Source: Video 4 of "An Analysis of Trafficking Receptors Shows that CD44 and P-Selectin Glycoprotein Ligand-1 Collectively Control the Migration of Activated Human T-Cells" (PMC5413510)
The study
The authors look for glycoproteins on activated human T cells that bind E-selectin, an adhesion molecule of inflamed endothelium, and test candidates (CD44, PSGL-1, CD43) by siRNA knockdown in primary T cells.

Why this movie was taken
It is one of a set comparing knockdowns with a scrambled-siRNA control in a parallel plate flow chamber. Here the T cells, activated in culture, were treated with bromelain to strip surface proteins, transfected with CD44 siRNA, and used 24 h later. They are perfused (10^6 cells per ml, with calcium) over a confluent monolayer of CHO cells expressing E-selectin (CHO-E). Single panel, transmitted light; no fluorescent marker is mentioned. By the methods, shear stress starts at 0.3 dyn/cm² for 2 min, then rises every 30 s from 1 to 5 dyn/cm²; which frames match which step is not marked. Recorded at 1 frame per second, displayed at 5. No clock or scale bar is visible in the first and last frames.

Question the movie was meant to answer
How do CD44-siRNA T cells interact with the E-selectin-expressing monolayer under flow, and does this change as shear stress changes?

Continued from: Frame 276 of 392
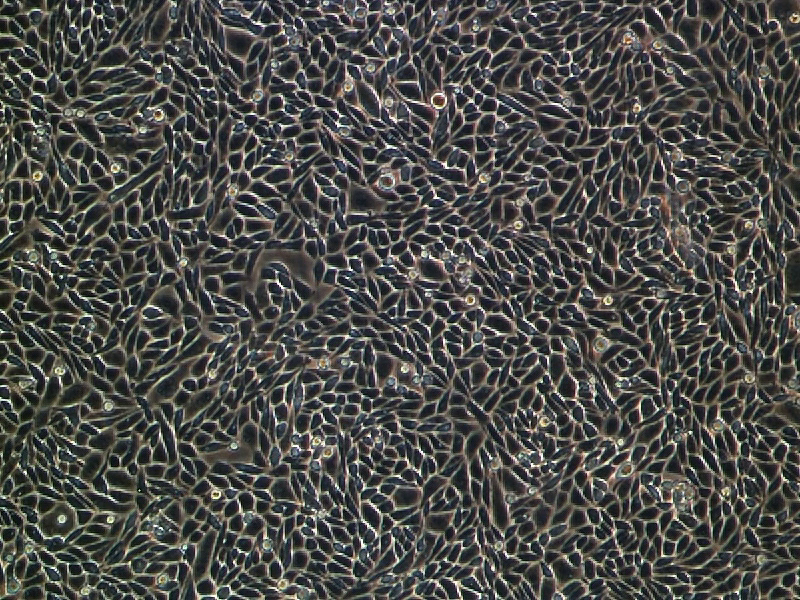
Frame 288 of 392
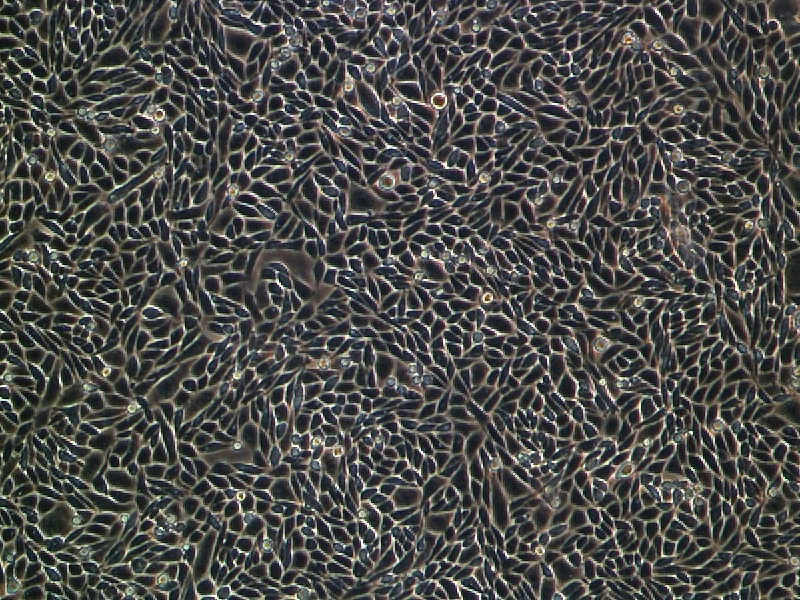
CD44-siRNA T cells stay tethered after the frame 273 slips, and several now roll steadily faster, as expected if bonds fail sooner but are still replaced under what may be 4 dyn/cm². Two roll almost evenly through four to five of their own diameters in 12 s, or 3 to 4 µm/s for a 10 µm cell. Near frame 177, followed cells covered only one to three in 15 s, though brighter, faster cells may be easier to track.

Braking continues too. One T cell covers nearly two diameters in the first 4 s but only about one in the next 8 s. Another barely moves for 2 s, advances about three diameters in 4 s, then slows, and one beside a spread CHO cell shifts about half a diameter. Their different timing gives no sign of a new step; the next is due near frame 302.

One fast roller can no longer be followed after frame 286 and may have detached. There is no mass loss, so residual CD44 or other ligands still support rolling.

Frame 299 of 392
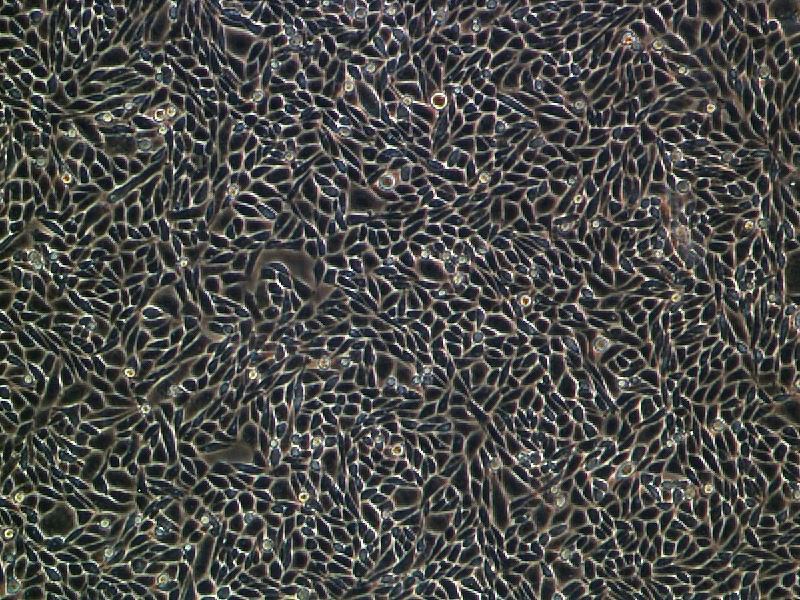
CD44-siRNA T cells roll on without letting go en masse, but several now cover more ground, so E-selectin bonds probably fail sooner under what may be 4 dyn/cm² while rebinding still brakes them. One T cell nearly holds for 2 s, leaps about three of its own diameters by frame 292, then slows step by step to under one in the last 2 s. Its seven diameters in 11 s, about 6 µm/s for a 10 µm cell, exceed the steady 3 to 4 µm/s of the previous interval. Another covers about six more evenly.

Others are held better: one creeps almost uniformly through one and a half diameters. Another barely moves until frame 297, then jumps nearly two as a neighbour, after advancing about four, almost stops beside other round cells. Such opposite changes suit local bond turnover; the step predicted near frame 302 is still untested.

Two T cells have newly appeared at the upstream edge, so residual CD44 or other ligands probably still support capture, although these two may have rolled in already tethered.

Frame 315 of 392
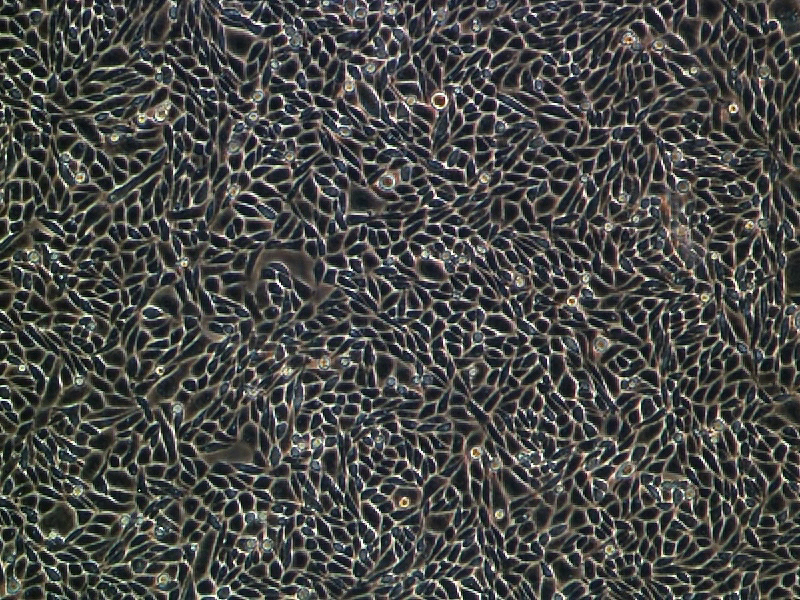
CD44-siRNA T cells stay tethered and keep rolling, with no clear collective response to the predicted frame 302 step. One bright T cell, already moving, covers about one and a half of its own diameters between frames 302 and 304, and a fainter one probably speeds up more. Both then slow, and a nearby T cell does not quicken until after frame 304. Only about one in nine of 35 followed cells doubles its speed here, against about a third near frames 213, 242 and 272. The cells therefore give little support for a rise toward 5 dyn/cm², although those already rolling fast might show a smaller relative change.

Those two bright cells advance about seven and nearly nine diameters in 16 s, roughly 4 to 5 µm/s for 10 µm cells. They surge together again between frames 312 and 315, but few others join them, so coincident bond failure explains it better than a shear change.

Others resist better: one travels about four diameters fairly evenly, and another only about two. With no mass detachment, residual CD44 or other ligands still allow bonds to be replaced, at rates that differ between cells.

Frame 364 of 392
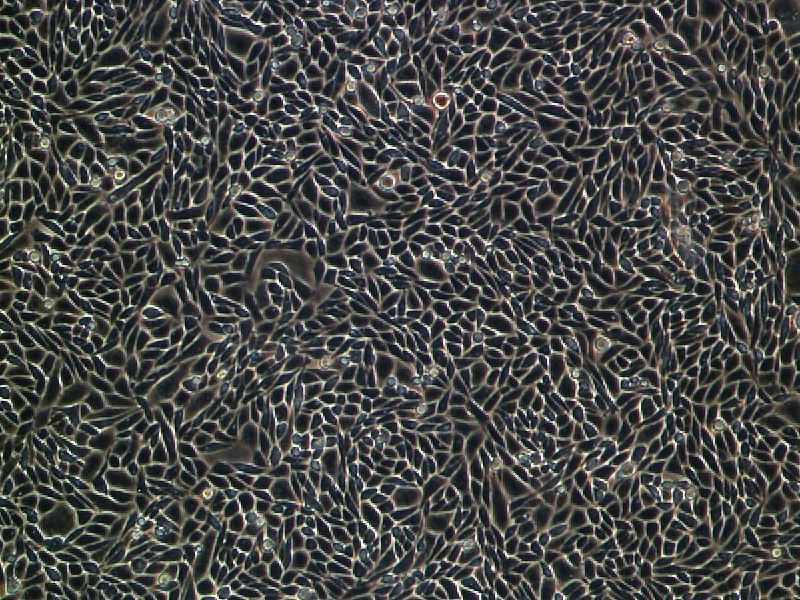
CD44-siRNA T cells still roll, so E-selectin bonds are being replaced, but the rolling population thins by nearly half, from about 45 to about 25 cells in view. There is no mass detachment. One T cell quickens to about three diameters between frames 331 and 339, then can no longer be followed and probably let go. Newly followed cells also become fewer, so detachment, rolling out of view, and reduced supply or capture could each contribute.

The cells that stay are well braked. One covers only about four of its own diameters in 49 s, slowing as it goes; another advances about seven and a third about 13, or roughly 1 to 3 µm/s for 10 µm cells. Two first appear near the upstream edge by frames 331 and 339, the faster one closing on a slower cell ahead. After about frame 340 the mean speed of followed cells falls from above 2 to about 1.4 µm/s, through added bonds, loss of faster rollers or weaker flow.

Rollers then surge together at frames 361 to 363, when about half of the 17 that can be followed more than double their speed, which suggests a change in flow. With a smaller response near frame 332, it extends the 30 s rhythm beyond the step counted as 5 dyn/cm², so that count and the present shear are uncertain.

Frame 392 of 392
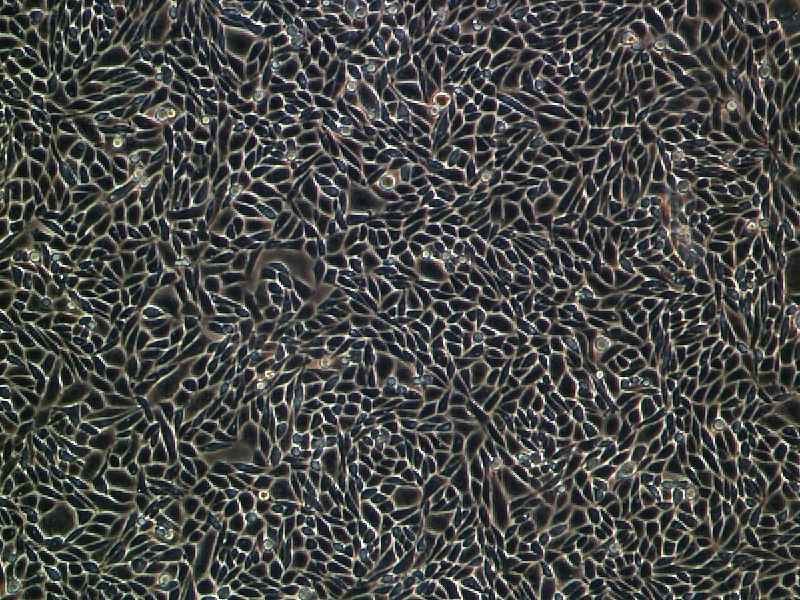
CD44-siRNA T cells are still rolling on an intact CHO-E sheet when the movie ends, so E-selectin bonds keep being replaced, although only about 20 rollers remain in view and the current shear is unknown. One T cell advances about seven or eight of its own diameters in 28 s, while two clustered near rounded cells creep only two or three. Their roughly 1 to 3 µm/s (10 µm cells) matches the previous interval, and no cluster of slips marks a step.

One T cell catches up with another by about frame 373, then slows to roll beside it, probably because it gained bonds or because contact impeded it. A newcomer at the upstream edge covers about four diameters by frame 383, then nearly holds. Another roller can no longer be followed after frame 364.

CD44 siRNA therefore did not abolish E-selectin rolling. Apparent shear rises brought slips, and rollers have dwindled gradually from a plateau of about 75 rather than detaching en masse. Residual CD44, PSGL-1 or CD43 could carry the rolling that remains. Any partial loss needs the scrambled control and knockdown efficiency.

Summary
E-selectin on the CHO-E sheet brakes T cells carried by flow: bonds known to be short-lived form at the front of each cell and break at its rear, so the cell rolls. The sheet began with only a few fixed round cells (0 s), some probably rounded CHO. CD44-siRNA T cells first streamed past at about 55 to 60 s and were being captured from about 65 s. Rollers reached a plateau of about 75 in view (150 to 240 s), mostly at 0.5 to 2 µm/s if 10 µm wide, with pauses and jumps as bonds probably failed and re-formed.

Many rollers surged together at about 183 to 186, 209 to 213, 240 to 242 and 269 to 272 s, close to the protocol's 30 s spacing. Most slowed again within seconds, but average speed stayed higher, roughly doubling by 275 to 300 s. No such surge came near 302 s; another came at 360 to 362 s. Rollers dwindled gradually to about 20 by 391 s, without mass detachment, while the sheet stayed intact.

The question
The movie answers this partly. CD44-siRNA T cells clearly tether and roll on the E-selectin monolayer (frames 99 to 177), and some still do at the end (frame 392). Rising shear probably changes their behaviour: about a quarter to a third of followed cells speed up together near frames 185, 212, 242 and 272. Untethered cells stream faster after the first two of these, which supports real flow changes. Renewed slowing suggests that bonds rebalance much of the load. Shear is unmarked, and the missing response near frame 302 and the late surge at frames 361 to 363 leave its later value uncertain. Fewer rollers late on could reflect detachment, exit, or lower supply or capture.

The movie cannot say how much binding CD44 normally contributes. The scrambled-siRNA movie shows more rollers at its plateau (about 110) at similar speeds, but also roughly half again as many untethered cells, so this pair does not show a loss. Knockdown efficiency, counts per delivered cell and the PSGL-1 and CD43 knockdowns are needed. Incomplete stripping could also matter: in neutrophils, bromelain clipped PSGL-1 without reducing tethering to E-selectin [PMC3823987].

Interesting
1. Neighbouring T cells roll very differently under shared flow: between frames 253 and 265, one crept about one diameter while another covered over four. I am confident of the difference, but not its cause. Uneven knockdown, ligand glycosylation or E-selectin patchiness could explain it. Staining rollers for residual CD44, PSGL-1 and sialyl Lewis x, and mapping E-selectin beneath them, would separate these.

2. T cells slip together and then brake within seconds (frames 270 to 276). In neutrophils on P-selectin, breaking one load-bearing membrane tether makes the cell jump forward [PMC4928115]; a shear step could break many at once, and rapid bond recruitment or catch bonds could then restore the balance. I am confident of the pattern and unsure of the mechanism. Logged shear steps with high-speed tracking, on E-selectin of defined density, would test it.

3. Some rollers slow beside other round cells: one caught up with another by frame 373, then rolled alongside. This could be steric obstruction, disturbed flow or T cell–T cell adhesion. My confidence is low, as few cases were seen. Comparing many encounters with and without L-selectin or PSGL-1 blockade, and with inert beads as obstacles, would help.

